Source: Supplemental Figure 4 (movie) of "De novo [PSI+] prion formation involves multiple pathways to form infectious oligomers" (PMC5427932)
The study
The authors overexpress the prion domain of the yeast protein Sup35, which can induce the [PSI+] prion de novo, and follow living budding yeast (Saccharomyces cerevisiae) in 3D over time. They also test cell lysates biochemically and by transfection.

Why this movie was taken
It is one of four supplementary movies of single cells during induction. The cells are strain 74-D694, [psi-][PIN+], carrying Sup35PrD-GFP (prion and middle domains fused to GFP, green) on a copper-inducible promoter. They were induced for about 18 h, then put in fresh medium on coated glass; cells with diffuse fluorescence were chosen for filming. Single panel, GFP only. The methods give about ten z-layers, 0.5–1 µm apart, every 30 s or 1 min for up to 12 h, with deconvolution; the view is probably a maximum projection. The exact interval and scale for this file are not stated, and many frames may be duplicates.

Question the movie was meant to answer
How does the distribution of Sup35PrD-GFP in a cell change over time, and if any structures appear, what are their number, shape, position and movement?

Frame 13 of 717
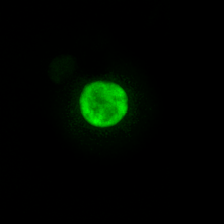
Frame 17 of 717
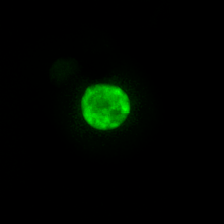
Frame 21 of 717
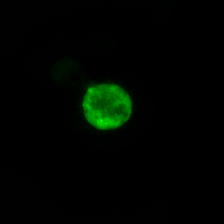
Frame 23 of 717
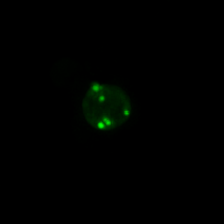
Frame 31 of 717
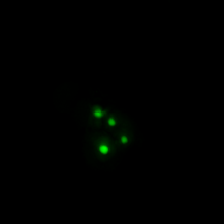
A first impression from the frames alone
Several Sup35PrD-GFP foci appear almost together while most of the pool is still dispersed. Between adjacent sampled frames the cell goes from a dispersed pool with two weak candidate spots to about six compact foci. Measured against the dim neighbour, the cytoplasm has fallen only slightly. Independent rare nucleation events should be staggered. Near-synchrony suggests a global trigger, such as crossing a solubility threshold, a change in cytoplasmic state after the move to fresh medium, or fast spreading of seeds. Nutrient, pH or crowding shifts can tip prion-like domains into condensates, so this could be phase separation first and amyloid later. A pause in recording or the duplicated frames could compress a slower process.

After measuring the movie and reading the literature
Several prion-protein dots brighten within about two minutes
In one yeast cell, five bright dots of a prion protein appear within two movie frames while most of the protein is still spread out; the source paper already describes and pictures this step, and the cause is untested.

Said first: no test of cause could be run. The even frames, z-stacks, [pin-] or drug controls are not available, so trigger, phase state and seeding are all untested.

What is seen, in one cell: up to frame 21 the cell is filled with mottled Sup35PrD-GFP; at frame 23 it holds five compact foci, at the shoulder, interior, flank and a pair at the opposite pole. Each frame is scaled to its own maximum, so the cytoplasm seems to collapse. Against the dim neighbour it does not: the ratio is 8.6-10.6 before, 8.7 at frame 21 and 9.7 at frame 23. The neighbour is only 2-3 grey levels by then, so this is coarse, and the lower quartile may fall 15-20% by frame 25.

Each focus gains 6- to 20-fold or so between the two frames. Implanted copies at 20% strength in frame 19 would have been visible; at 10% not reliably. By LoG score only the shoulder exceeds texture at frame 21, and a flank patch in frame 17 has as much aperture excess. So earlier small seeds are allowed but, for four of five foci, not shown. This counts against my preferred reading.

The other movies do not repeat the synchrony. Supplemental Movie 3 has a multi-focus cell, but its foci cross the same score at frames 60 to 75. Movies 1 and 2 mainly show single-focus pathways. Near-synchrony is therefore seen in one of two multi-focus cells.

The paper already has this event. Its Results describe 'simultaneous formation of several small' foci, and Fig. 2a row IV shows this cell: one arrowhead at 09:00, three at 20:00, bright foci at 21:00. Other panels fit about one minute per frame; the supplement legend implies 27 s. Either makes a long pause unlikely. The authors' bottom and upper-right marks at 20:00 are not above texture in my measurement.

Independent foci need not look staggered if hidden seeds grow from one supersaturated pool; SDS-resistant species precede visible foci in culture. I hold that at about 50%. A cell-wide trigger or condensate stays possible at about 20%: NM-GFP stayed diffuse on acidification in this strain (PMC10526957), but at lower expression, and reports conflict. Spreading from a first seed (15%) and refocus or deconvolution exaggerating the jump (10%) also remain.

Verdict: the observation is real but already stated and figured by the authors; only the neighbour-normalised level, from one cell, is added.

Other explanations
(1) Cell-wide trigger or phase separation first: about 20%. For: abrupt rise at undepleted pool, round dots that merge, 4 of 5 without precursor. Against: at least 20 min of diffuse fluorescence in fresh medium beforehand; Movie 3 is staggered and its foci become lines; NM-GFP stayed diffuse on acidification, also in 74D-694 (PMC10526957), though at SUP35-promoter level, and reports conflict (PMC11736011). The dim neighbour stays diffuse but expresses about tenfold less, so it is no test. (2) Fast spreading or fragmentation from a first seed: about 15%. For: the shoulder leads. Against: no travelling particle resolved at this sampling; not tested with even frames. (3) Refocus, per-frame deconvolution or projection exaggerating the jump: about 10%. For: intensity sum over neighbour rises 1.7-fold, which a projection or refocus could give. Against: no lateral displacement at the step, foci persist. (4) Recording gap: about 5%. Fig. 2a stamps the step as 20:00 to 21:00, and four panels fit 1 min/frame by eye.

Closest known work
Nearest: PMC5427932 (opened), the source itself: same cell, same event, 'simultaneous' stated and pictured. PMC4287349 (opened, passages): in [PIN+] cells Sup35 first forms one or a few dots; the perivacuolar one grows while the others disappear; the passages read give no minute-scale onset. PMC10526957 (opened, passages): NM-GFP does not condense on acidification; no overexpression. PMC11736011 (opened, passages): osmotic Sup35 condensates, different trigger. PMC3098188 (abstract only): Sup35-GFP rings in [PIN+]. Left as new: only the neighbour-normalised measurement in one cell.

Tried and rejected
Duplicate or splice search: no exact duplicates among the odd frames, no jump in position at 21-23; drift jumps do occur at 9-11 and 29-31. Even frames could not be opened. Linear back-extrapolation of bottom-focus growth (a check with) puts onset near frame 20, but frame 21 is dimmer than that predicts, so growth was not linear. Summed intensity over neighbour was not used as mass because the projection under-counts the diffuse pool. The neighbour search after about frame 31 picks up halo and was dropped. My earlier wording that two sites were already present at frame 21 was narrowed: only the shoulder exceeds texture by LoG.

